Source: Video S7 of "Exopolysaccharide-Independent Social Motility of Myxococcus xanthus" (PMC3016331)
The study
The authors film M. xanthus strains under viscous 1% methylcellulose medium and test what type IV pili, exopolysaccharides (EPS) and the underlying surface do in S motility.

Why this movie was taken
It is one of a pair comparing the same strain on unblocked and blocked polystyrene. Cells are MXH2265 (ΔaglZ), which lack A (adventurous) motility but have pili and EPS. Here the polystyrene was pre-coated with SuperBlock blocking buffer; the assignment to the blocked surface rests on the caption and file number, as no label in the frames confirms it. Single panel, greyscale, inverted microscope, 60× objective, 32°C, with no fluorescent marker. Coloured dots and lines are manual tracks of selected cells, one colour per trajectory; the methods say cells were tracked at their leading poles. Images were taken 10 s apart, after about 1 h under methylcellulose; some movie frames are repeats. No clock or scale bar is visible.

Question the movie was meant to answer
On a blocked surface, do isolated cells and cells in groups move, and along what paths?

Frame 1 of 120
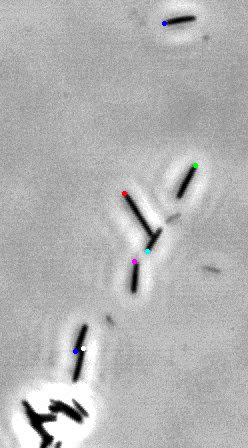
Myxococcus xanthus pulls itself along here with type IV pili. In S motility, pili extend from the leading pole, bind a surface or exopolysaccharide (EPS) on neighbouring cells or left on the substrate, and retract, driven by the PilT ATPase, dragging the rod forward. Periodic reversals move the active pili to the opposite pole. Because ΔaglZ removes the gliding (A) machinery, sustained directed travel should depend on pili. SuperBlock probably coats the plastic with protein and may weaken pilus or EPS attachment to it, so the test is whether a lone cell still finds something to pull on, or needs neighbours or deposited EPS.

At the start, several rods lie alone or nearly so, while others form a tight cluster at the lower edge, where EPS on adjacent cells could offer anchors. Near mid-field, a long rod, perhaps close to division, touches a shorter one. Just above the cluster, two rods meet end to end, with both tracking marks at their junction; they may be newly divided sisters or a chance contact. The marks elsewhere sit at single poles, the authors' choice of leading end. Neither pili nor EPS is visible, and one frame cannot show which cells are moving.

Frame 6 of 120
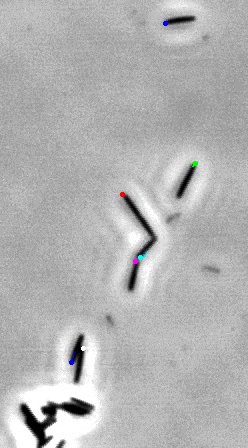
Cells beside neighbours travel while the isolated cell barely moves, as expected if pili on this surface pull mainly on neighbouring cells or their EPS. Just above the cluster, the upper rod advances a little under half its length, sliding alongside its partner, which stays almost in place. That makes the partner a plausible anchor, though the cluster beyond or EPS on the plastic could also serve. Their separation into overlapping rods shows two distinct cells; whether they are sisters remains open.

At mid-field, the short rod slides lengthwise past the long cell's end until its leading pole reaches the rod below. That rod keeps its near pole in place while its far end swings slightly, so it is probably being nudged or tugged rather than travelling. Cells in the cluster also rearrange. The lone rod at the top hardly shifts, and the one beyond the long cell edges forward only slightly. With repeated images discounted, this interval is two steps, about 20 s, too short to call either immobile.

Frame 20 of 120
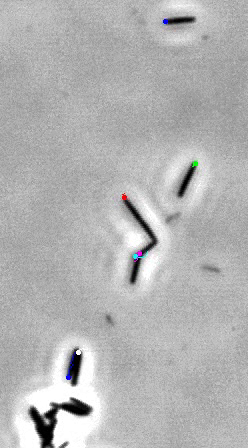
Cells in contact keep drawing together while the separated rods gain almost no ground, which strengthens the case for neighbours or their EPS as the pili's main anchor here. Above the cluster, the faster rod slides about another half length along its partner until the two lie almost fully side by side. The partner also edges toward the cluster, so it was not a fixed post; both may be pulling on the cluster or its EPS, although passive drag by the first rod is possible.

At mid-field, the lower rod shifts lengthwise toward the short one and their leading poles pass each other, so it is now travelling, beyond the swing noted earlier. This suggests mutual pulling, though one cell could be hauling the other. The long cell slips slightly toward them, opposite to its marked pole, perhaps dragged. In the cluster, one outer rod swings inward. The lone top rod only pivots slightly, and the rod beyond the long cell holds its leading pole nearly in place.

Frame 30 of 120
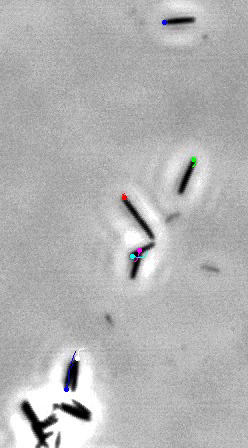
The pair above the cluster is now travelling toward it together, which suggests the anchor lies ahead of both cells. The faster rod gains roughly a third of its length, mostly late in the interval, and draws level with its partner's front end. With little of the partner left ahead of it, pili reaching the cluster, or EPS spread around it, become the more likely source of pull. The partner follows by a smaller amount with its marked pole trailing, so it has either reversed or is being dragged.

At mid-field, the lower and short rods slide farther past each other, the lower one advancing lengthwise, as expected from mutual pulling. The short rod also parts from the long cell's end, while that cell's marked pole stays put. Cluster cells spread and reorient.

The rod beyond the long cell advances about a tenth of its length toward its marked pole, so isolation limits travel without abolishing it; residual pilus or EPS attachment, or passive drift, could explain this. The lone top rod barely shifts.

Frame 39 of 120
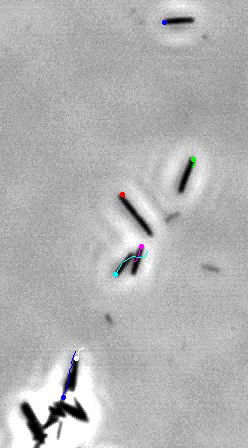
The faster rod near the cluster is now pulling ahead alone, which fits an anchor on the cluster or its EPS. It gains about a quarter of its length, passes its partner's front end and brings its leading pole to the cluster's edge, where cluster cells close up around the meeting point. The partner stays put despite lying alongside, so this advance does not drag it along.

At mid-field, the short rod travels about a cell length across and off the lower rod's flank, turning until roughly 25° separates the two, about half the earlier angle, while the lower rod edges the opposite way. Opposed sliding still suits mutual pulling, but the short rod's leading pole now diverges over open surface, so some grip on the plastic or deposited EPS is possible.

The long cell, no longer touching the short rod, shifts slightly toward its marked pole, reversing its earlier slip; weak pilus pulling or passive relaxation could explain this. The two isolated rods gain almost nothing, so travel here still depends largely on neighbours.

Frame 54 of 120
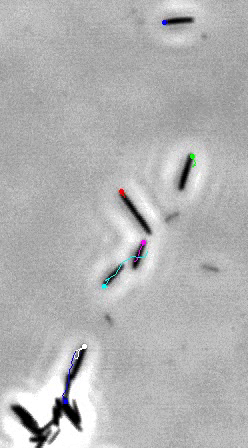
The partner above the cluster now travels away from it, marked pole first, after holding still early in the interval. It gains roughly a third of its length and swings outward, leaving only a short overlap with the faster rod, whose tip has edged in among cluster cells that reorient around it. A pole switch would explain this, with pili gripping deposited EPS or weakly held plastic, but recoil from an earlier pull or pushing between the cells is also possible.

At mid-field, the short rod advances in steps with a brief backslip, about half its length onto open surface, while the lower rod edges toward the long cell. With only their rear ends still close, mutual pulling from leading poles explains less, so grip on the substrate gains weight.

The long cell and the isolated rod beyond it shift slightly the same way, while the lone top rod stays put. Passive drift could contribute; neither small shift demonstrates pilus-driven travel.

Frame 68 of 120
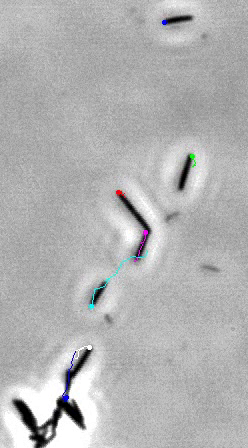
The short rod now travels alone, the best evidence so far that a cell can advance here without touching a neighbour. It moves nearly a cell length, leaving a gap of more than a cell length behind it, and bends its path toward the cluster. Deposited EPS or weakly held plastic could supply the grip; in other work, isolated cells lacking A motility move on polystyrene under 1% methylcellulose (PMC4731782). The turn also fits pili reaching the pair ahead, but the gap there was still about two short-rod lengths. Pili are micrometres long in other work (PMC7668184), and without a scale I cannot say whether they would span it. Its steps coincide with repeated images, so I would not read them, or those noted earlier, as pauses between retractions.

The lower rod travels the opposite way by about two fifths of its length, until its leading pole meets the long cell's end, as expected if that cell or its EPS is the anchor. The long cell shifts slightly, probably nudged or tugged.

The partner only pivots outward about its contact with the faster rod, which slips back slightly, so sustained travel after a pole switch looks less likely. The two isolated rods stay essentially in place.

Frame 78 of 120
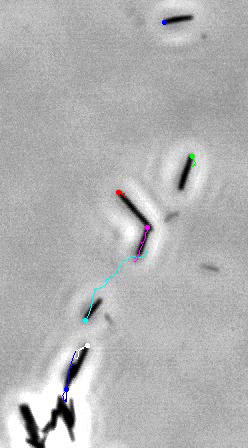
The faster rod by the cluster now retreats, so its hold there was temporary. Its tip leaves the cluster edge and withdraws about a quarter of a cell length, extending the slight backslip noted earlier. The partner pivots back into line, and the two overlap more. A polarity switch could have put pili at the opposite pole to work on the partner or its EPS, but loss of grip, recoil or a push from the reorienting cluster cells would look the same.

The short rod keeps travelling alone, about half a cell length, closing over a third of the gap to the partner's exposed pole. Its heading strengthens the idea that pili reach that cell or EPS around it, although deposited EPS on the plastic still fits.

The lower rod edges farther along the long cell's end, late in the interval, consistent with pulling on it. The long cell's marked pole and both isolated rods stay essentially in place. Cells out of contact therefore differ clearly in how far they travel; a difference in usable anchorage is one explanation, and a difference in pilus activity is another.

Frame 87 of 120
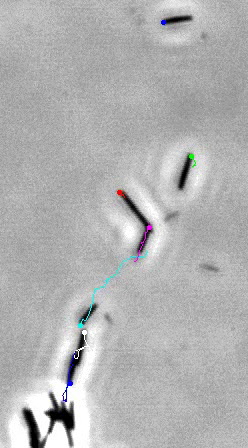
The partner above the cluster and the short rod now close on each other from both sides, as expected if pili from one or both cells bridge the gap. The partner travels marked pole first by roughly two fifths of its length, straightening toward the short rod, which advances by about a third of its own. Their facing poles are now nearly touching. Mutual pulling fits best, though each could still be gripping deposited EPS between them. The partner's renewed travel away from the cluster makes a pole switch more plausible than I allowed at frame 68.

The faster rod follows by a smaller amount with its marked pole trailing, widening its gap from the cluster; drag by the partner or its own reversal would both explain this. Cluster cells reorient, one swinging a pole outward.

The lower rod and long cell shift only slightly together, and both isolated rods stay essentially in place. Having a neighbour within pilus reach may be what permits travel, but distance alone does not sort these cells: one isolated rod lies nearer the long cell than the short rod was to the partner when it set out alone. That isolated rod's marked pole faces away from the long cell, so which pole is active may also matter.

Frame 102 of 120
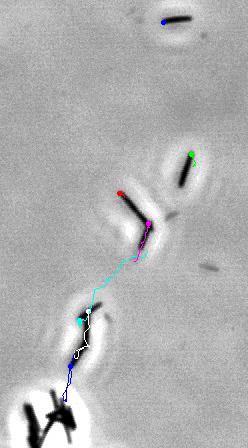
The partner now makes nearly all of the advance, reaching the short rod and sliding against it. It gains roughly three fifths of its length, mostly in the later part of the interval, and its leading pole passes the short rod's pole and overlaps its flank. The short rod stops advancing: it pivots across the partner's path while its leading pole shifts only slightly sideways and back, as if pushed or tugged. This tempers the mutual pulling I favoured at frame 87; one-sided pulling by the partner, on the short rod or on EPS around it, fits better.

The faster rod follows by about half its length, marked pole trailing, and opens a clear gap from the cluster. Its near-matched travel suggests that it is dragged along or has itself reversed and pulls on the partner; recoil from the cluster now looks less likely.

Cluster cells fold closer together. The lower rod edges slightly along the long cell's end, and the isolated rods barely shift, so neighbours remain the best predictor of travel.

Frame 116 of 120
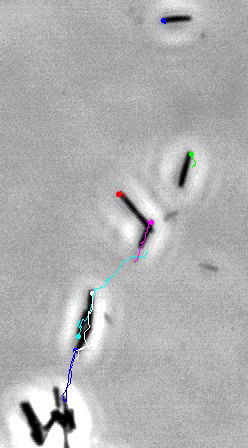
The short rod and the partner now slide past each other in opposite directions, so the mutual pulling I downgraded at frame 102 looks likely again. The short rod first swings out of its crosswise position into line with the partner. Late in the interval it slides toward the cluster by roughly half its length, while the partner advances the opposite way by a little over half of its own. Pili on each leading pole gripping the other cell or its EPS would drive such opposed sliding, and side-by-side contact would offer more EPS to bind; pushing may have helped the alignment.

The partner's leading pole also reaches the short rod's earlier path, so it could be gripping EPS left there, although no trail is visible. The faster rod follows by about half its length, marked pole trailing, either dragged or pulling on its neighbours.

Cluster cells spread again without leaving. The lower rod, long cell and isolated rods barely shift, so contact alone does not guarantee travel.

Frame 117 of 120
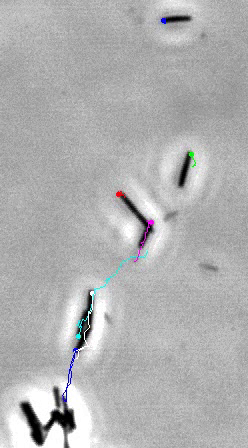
No cell, in contact or alone, visibly changes position here. The short rod and partner keep the same overlap, the faster rod still trails behind them, and even the restless cluster cells hold exactly the same arrangement. Because this movie contains repeated images, this is probably the same moment shown twice, so it does not show that pilus retraction has paused or that the cells have lost their grip. Mutual pulling between the short rod and partner therefore remains likely but untested by this step, and the stillness of the isolated rods adds nothing to the case that they lack anchorage.

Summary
In S motility, *M. xanthus* pili extend from one pole, bind EPS or a surface, and retract, pulling the rod forward. Without A motility, these cells probably pull mainly on neighbours or their EPS here. Each distinct image is shown for about five frames; with 26 images 10 s apart, the movie spans about 250 s, assuming none was dropped.

By frame 30 (about 70 s), two rods near the cluster slid alongside each other toward it, while the short and lower rods at mid-field passed each other. The short rod then crossed open surface (frames 54–87, about 120–190 s), and the lower rod moved to the long cell and largely stalled. The faster rod touched the cluster around frames 44–68 (100–150 s), then withdrew. By frame 87 its partner, moving away from the cluster, had nearly met the short rod; by frame 116 (about 250 s) those two had slid past each other in opposite directions, with the faster rod following. Pole switching fits the withdrawals, but drag could contribute. The isolated rods gained little ground throughout, and cluster cells kept rearranging without dispersing.

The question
Partly. Cells near neighbours moved, along paths that led toward other cells, along their flanks or back again (frames 6–39 and 87–116). The top isolated rod made no sustained journey; the other shifted by about a third of its length, about half of that by frame 30 and most by frame 49. Specks in the field stayed fixed, so this was not stage drift, though passive sliding could explain it. The short rod is the exception: it advanced nearly two cell lengths in about 70 s without contact, but toward another cell and after leaving neighbours (frames 54–87). So isolation usually, but not always, meant little travel. In the paired movie captioned as unblocked, one rod left its neighbours, crossed about three cell lengths of open plastic in under 5 min and ended nearly upright, which fits blocking as a hindrance to lone cells. With only two steadily isolated rods here and one such cell there, this cannot show that blocking caused the immobility, that pili drove the movement or that EPS supplied the anchor. In other work, isolated cells lacking PilT do not move in 1% methylcellulose (PMC3158785).

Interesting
1. The faster rod retreated almost along its outward path, its marked pole ending near its starting point (frames 68–116). It may have reversed along its own EPS trail, or been dragged by its partner. Confidence: high for the path, low for the cause. Test: label EPS with fluorescent lectin, image a polarity marker such as PilT–fluorescent protein, and compare *frz* mutants.

2. The short rod turned toward the pair while still about two of its own lengths away, and the partner's leading pole later reached the short rod's old track (frames 54–116). Long pili may bridge the gap, or cells may follow deposited EPS. Confidence: moderate for the approach, low for mechanism. Test: label pili fluorescently and compare EPS-negative neighbours with purified EPS patches.

3. The lower rod and long cell stayed in contact yet hardly travelled after frame 78, whereas the other pair slid freely. Opposed pulling, inactive pili or strong adhesion could stall them. Confidence: high for the stall, low for the cause. Test: image pili and reversals in many contacting pairs, and separate them with optical tweezers.

